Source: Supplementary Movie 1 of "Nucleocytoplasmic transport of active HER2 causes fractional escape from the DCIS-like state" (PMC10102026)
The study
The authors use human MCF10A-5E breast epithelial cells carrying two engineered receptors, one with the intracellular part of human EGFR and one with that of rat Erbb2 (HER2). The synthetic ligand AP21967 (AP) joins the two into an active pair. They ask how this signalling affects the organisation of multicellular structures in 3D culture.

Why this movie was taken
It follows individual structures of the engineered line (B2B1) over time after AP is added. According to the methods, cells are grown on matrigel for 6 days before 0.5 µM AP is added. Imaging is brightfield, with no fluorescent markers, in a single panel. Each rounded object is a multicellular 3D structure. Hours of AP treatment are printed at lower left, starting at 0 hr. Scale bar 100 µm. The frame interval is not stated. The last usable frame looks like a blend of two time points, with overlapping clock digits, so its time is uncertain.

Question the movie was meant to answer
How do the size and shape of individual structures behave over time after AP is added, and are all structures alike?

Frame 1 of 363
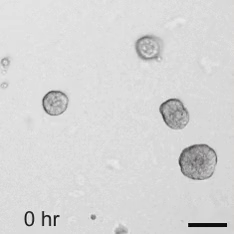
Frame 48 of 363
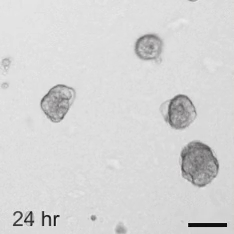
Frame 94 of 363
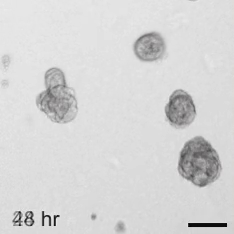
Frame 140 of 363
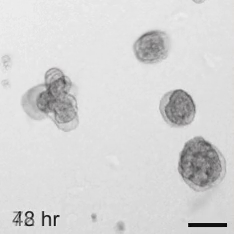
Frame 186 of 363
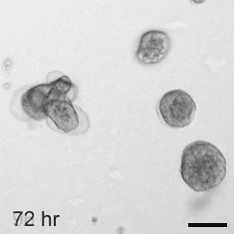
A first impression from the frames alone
One of four structures escapes compact growth early, and the escape lasts. Frames: under one AP dose, a smooth 65 µm ball is lopsided at 24 hr, three-lobed at 48 hr and a mass about 260 µm across at 168 hr, while three neighbours gain only about 1.3- to 2-fold in area. The result looks two-state rather than graded, and neither starting size nor outline predicted it. Inference: the heterodimer may need to pass a threshold (receptor dose or balance, receptor trafficking, feedback strength) before a structure loses its confinement. If near-spherical, tenfold area means about 30-fold volume, or roughly five doublings in 168 hr, against about one in the neighbours. Four structures and no untreated control limit the claim.

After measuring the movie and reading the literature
One of four breast-cell balls breaks out early
When a HER2–EGFR signal was switched on in small balls of breast cells, one of the four filmed balls became a large lobed mass while the other three stayed compact, which is the partial response the source paper was written to explain.

The two-state threshold cannot be tested here: there are four structures, one movie, no untreated movie and no marker. What can be said is that when EGFR–Erbb2 signalling is switched on, 1 of 4 breast epithelial structures loses its round form and keeps growing, while 3 of 4 remain compact. The movie is really seven images cross-faded together.

The left structure grows 1.7-fold in area by 24 hr, 2.7-fold by 48 hr and about 10.4-fold by 168 hr, and its outline becomes concave by 48 hr. The neighbours end at 1.8-, 1.6- and 1.4-fold and never fall below 0.94 in solidity. They share the same images, so focus or display scaling does not explain the difference. Five volume doublings against about one is reproduced only if growth in depth matches growth in the plane, which was not seen.

Several measurements modify the reader's account. Two neighbours shrink after 120 hr and the bottom one after 72 hr. The bottom structure bulges at 24–48 hr and smooths by 72 hr, so bulging is not escape. The escaper was the smallest at the start, so size cannot be dismissed as a predictor. All four lie well above the median area in Supplementary Fig. 1f, read by eye, so they are not a typical sample.

The paper already owns the result. Fig. 1d prints this field with an arrow on this structure. About 35% of outgrowths become 'DCIS escapees' with AP and about 10% without, detectable at 48 h and obvious at 72 h, scored by hand as three or more lobes. The reader's threshold has the form of the authors' proposal: CSE1L variation plus miR-205–KPNA1 feedback makes ErbB localisation switch-like. Perturbing CSE1L changes escape frequency, although the two knockdown hairpins differ in strength. The 72/28 split is a model output, and the authors concede alternatives. None of this is tested in the filmed structure, which might also have lobed without AP.

What might go beyond the paper is small. At 24 hr the escaper is ahead in size at every threshold, but opposing one-pixel outline errors would erase that lead, and the escaper would be the fastest of four by chance one time in four. Related ErbB2 acinus papers report multi-acinar outcomes at endpoints. I score this as a correct observation already in the source paper.

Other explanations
1. AP-independent lobing. DEs occur in about 10% without AP and roughly 8–20% across derived lines, so by my arithmetic a quarter to a third of +AP DEs might occur anyway. Also for: multi-acinar frequency in overlay culture did not depend on ErbB2 activation in PMC4608012. Against: round at 0 hr, lobed within 48 hr of AP. No untreated movie to test it. About 15–20% for this structure.
2. Two founder cells or fusion. The Methods exclude two-lobed forms for this reason. Against: one smooth ball at 0 hr, three lobes, no second object nearby. Under 5%.
3. Receptor dose differences between cells. B2B1 is a subclone, which lowers but does not remove this. Not measured in this structure. About 15%.
4. Continuous response. The bottom structure's transient bulges fit a partial response. The paper calls B2B1 penetrance 'all-or-none' but scores it by a manual lobe cut-off, which imposes two classes. Four structures cannot decide.
5. Imaging artefact. Rejected as the cause: stable over thresholds, and three neighbours in the same images stay compact. Focus and overlap do affect late area and the volume estimate.

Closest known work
PMC10102026 (source, opened): same field, structure and claim, with population counts and a mechanism. Nearest known.
PMC4608012 (opened in passages): MCF10A.ErbB2 acini classed as normal, disrupted, invasive or multi-acinar; multi-acinar frequency rose with ErbB2 activation only in embedded culture. Same: mixed outcomes under one dimeriser. Differs: ErbB2 construct, day-30 endpoint.
PMC2754445 (opened in passages): constitutively active ErbB2 gives larger, filled multi-acinar structures. Same phenotype family; no inducible timing or per-structure fate.
Earlier reports of a fractional response (source refs 9 and 11) were not opened; I rely on the source's statement of agreement.
Left as new: only a tentative 24 hr size lead in 1 escaper and transient bulging in 1 compact structure.

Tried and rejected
Loose thresholds and the first tight segmentation merged an out-of-focus smear with the bottom structure from 72 hr and gave false low solidity or inflated area; repeated with a larger opening. The blurred top structure is threshold-sensitive (final fold 1.76–1.98). Repeat frames within a hold give the same areas and were not counted as replicates. A one-pixel worst-case test weakened the 24 hr lead. The scale bars of the movie and Fig. 1d agree (200 µm is about one third of the panel). Two-state behaviour could not be tested with n = 4. Peer-review search for 'movie', 'bimodal', 'threshold' found nothing. Searches for time-lapse of single acini after ErbB2 activation returned no closer paper.

